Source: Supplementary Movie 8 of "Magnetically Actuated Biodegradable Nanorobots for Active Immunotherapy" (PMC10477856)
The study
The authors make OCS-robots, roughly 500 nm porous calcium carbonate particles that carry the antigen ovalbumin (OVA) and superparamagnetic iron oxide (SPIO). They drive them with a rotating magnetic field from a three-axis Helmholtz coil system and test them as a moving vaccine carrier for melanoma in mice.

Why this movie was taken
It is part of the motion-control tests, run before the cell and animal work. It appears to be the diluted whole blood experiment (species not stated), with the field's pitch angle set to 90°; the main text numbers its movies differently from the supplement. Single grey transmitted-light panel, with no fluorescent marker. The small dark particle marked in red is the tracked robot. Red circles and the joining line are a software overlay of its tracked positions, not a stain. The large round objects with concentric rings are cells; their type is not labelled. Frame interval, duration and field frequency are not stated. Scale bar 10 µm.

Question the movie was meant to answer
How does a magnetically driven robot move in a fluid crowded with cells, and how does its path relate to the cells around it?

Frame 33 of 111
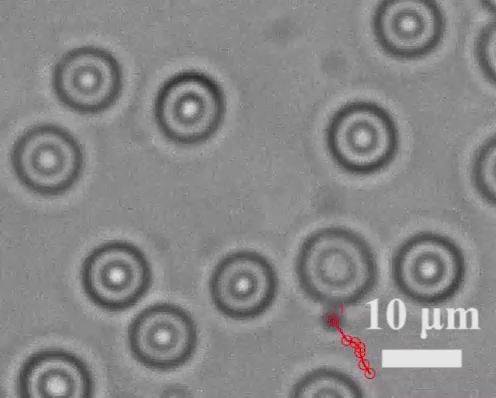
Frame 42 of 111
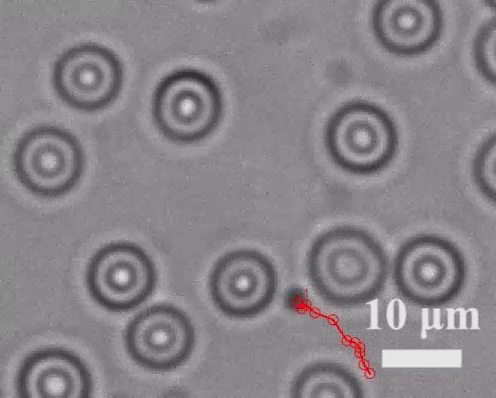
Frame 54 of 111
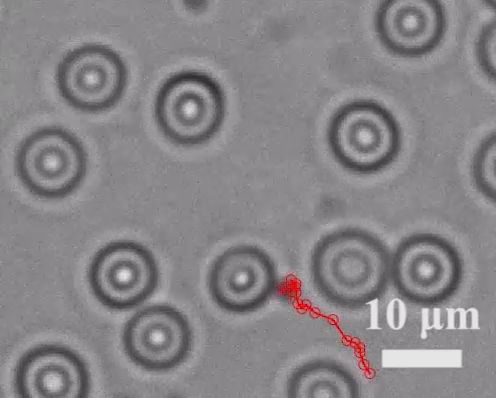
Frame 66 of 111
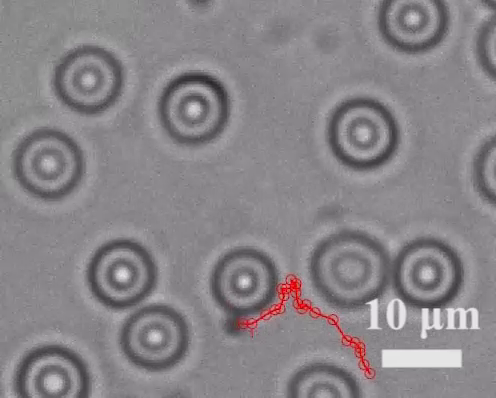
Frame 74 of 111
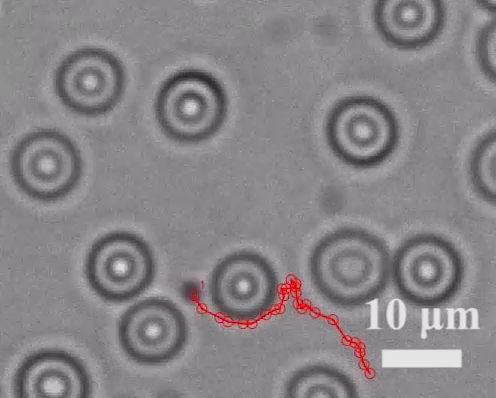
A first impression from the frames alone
One constant drive heading plus blocking cells may explain most of the bends: similar open-plasma headings and the same departure point on two cells. SEEN: read by eye, the robot's bearing sweeps about 180-190° around each of the two cells, with its centre roughly 5.5-6.5 µm from the cell's centre for most of each arc. It starts to peel off both cells at nearly the same rim position (bearing roughly 155-160°, the lower-left side). It then heads up and left, as it also did in the first run (21-33); the three open runs lie within about 20-25° of one another. INFERENCE: a robot driven along a fixed heading should slide along any cell in its way and leave where the heading becomes tangent to the rim, which for this heading is about the observed place. Notes 5-10 treated the curves as steering or guidance case by case and did not test a single fixed heading. If correct, much of the apparent targeting path is passive deflection by cells. The downward leg at 51-62 does not fit blocking alone and needs something more (separate finding).

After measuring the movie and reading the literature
Robot's neighbours swirl clockwise as it rounds cells
A steady push blocked by cells does not explain this magnetic particle's path round blood cells: it rounds the cells it touches clockwise, and nearby cells are carried clockwise about it, as if it also spins like a top, although an operator changing its heading could still have drawn the same path.

No coil log and no reversed-spin run exist here, so the cause of this path cannot be settled. What can be tested is whether one heading plus blocking cells is enough, and it is not.

The first reader's geometry is largely right. Three open runs head 125°, 124-134° and 110°, and the robot sweeps 153-194° round cell A and 176-190° round cell B at about 5.2-6.5 µm. The shared departure point is looser than stated and is weak evidence, because a smooth departure from a rim is always tangential.

A robot pushed toward 125° should split its choice of side at bearing -55°. It meets A near 0° and B near -10 to -16°, so it should go over the top. A 125° blocking simulation does so at 2 of 2 cells; the robot goes under both. Over frames 47-59 it moves 2.2 µm against that heading.

The cells show something else. Within 6 µm they move clockwise about the robot at 0.29 µm per step, fading by 10-15 µm, with little radial motion; time-shifted controls stay below 0.109 against 0.236 within 8 µm. The mean is clockwise in 5 of 5 near cells and survives leaving out any one. As the robot slips left between B and P, B moves right and P left. In Movie 7, the declared spinning mode, the 1 neighbour tracked goes 191° clockwise.

The robot's own direction is less uniform. Its net sweep is clockwise on 4 of 5 cells approached within 8 µm, one of them only 11°, and counter-clockwise by 82° on P, which it never touches.

A 125° drive plus a clockwise swirl predicts five steps ahead to 1.55 µm, against 3.71 for one-heading blocking and 8.72 for reversed swirl, and holds when trained on one half of the path and tested on the other. But blocking with five free headings reaches 1.34 µm with two more parameters, so the path alone does not exclude an operator steering, and phase control was available. Run freely, the swirl model stalls beside B and P and lags on A.

The swirl is seen; the spin behind it is inferred. A tilted rotation axis would supply it, and Fig. 3G draws one. The authors present the path as intelligent bypass and treat spinning and rolling as separate modes. Cambered magnetic wheels that spin and roll and cells orbiting a towed spinner in simulation are known. What remains is a new case of a known kind: measured circulation of neighbours round one robot said to be rolling.

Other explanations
(1) One fixed heading, passive blocking only (about 5%). For: similar open headings. Against: a 125° push should divide at bearing -55°; the robot meets A near 0° and B near -10 to -16°, so it should go over the top. A 125° blocking simulation does so at 2 of 2 cells; the robot goes under both. It moves 2.2 µm against that heading over frames 47-59. With the fitted heading (159°) blocking does go under B, but still over A.
(2) Operator steering with blocking (about 30% as main cause). For: motion was controlled by frequency and phase; cell-free turns occur in Movies 3 and 4; five headings fit the path as well as swirl. Against: it needs turns timed to each cell, and by itself does not make neighbours circulate. Both may act together.
(3) Robot pushes cells aside. Against: radial motion about 0. It is not zero for each cell: drift-corrected sums are B +1.6 µm, L +1.2 µm, P -1.3 µm.
(4) Attraction or adhesion to the rim (about 5%): could hold the distance, gives no handedness; not tested.
(5) Drift or tracking error. Drift 0.7 µm in total; without correction 0.232; with 0.5 µm jitter 0.21-0.26.

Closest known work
PMC4725760 (opened), nearest for the drive: magnetic microwheels pass from flat spinning to upright rolling with camber, and side-slip. Same: one rotating field mixes spin and roll. Differs: no travel round cells in the passages read.
PMC11767921 (opened), nearest for the swirl: numerical model in which a bacterium orbits a spinning magnetic sphere that is also towed. Differs: simulation; the sphere does not walk round the cell.
PMC8020797 (opened): spherical microrollers stall while still spinning at steep steps and stick around cell nuclei. Differs: no handed circling in the passages read.
PMC10477856 (source, opened): same path, read as bypass.
Abstracts only: PMC9586970 (rolling in confinement), PMC8874381 (vision-based obstacle avoidance).
Left as new: measured clockwise motion of 5 of 5 near cells about a robot in declared rolling mode, with clockwise arcs on the 3 cells it clearly rounds.

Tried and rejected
First tracking failed from bad starting points and a dark-blob search caught on cell rims; redone from the overlay circles, whose dark-blob track was not used. First Movie 7 tracking failed; redone with a ring template. Spin sense from the robot's five-pointed wobble was rejected as possibly aliased. Swirl without drive fits badly (5.25 µm). Departure angle as evidence for one heading is partly circular. Dropped from my first draft: 'clockwise round every cell it meets' (P is passed the other way), the 75% probability (steering fits as well), and a paper id that no search had returned.

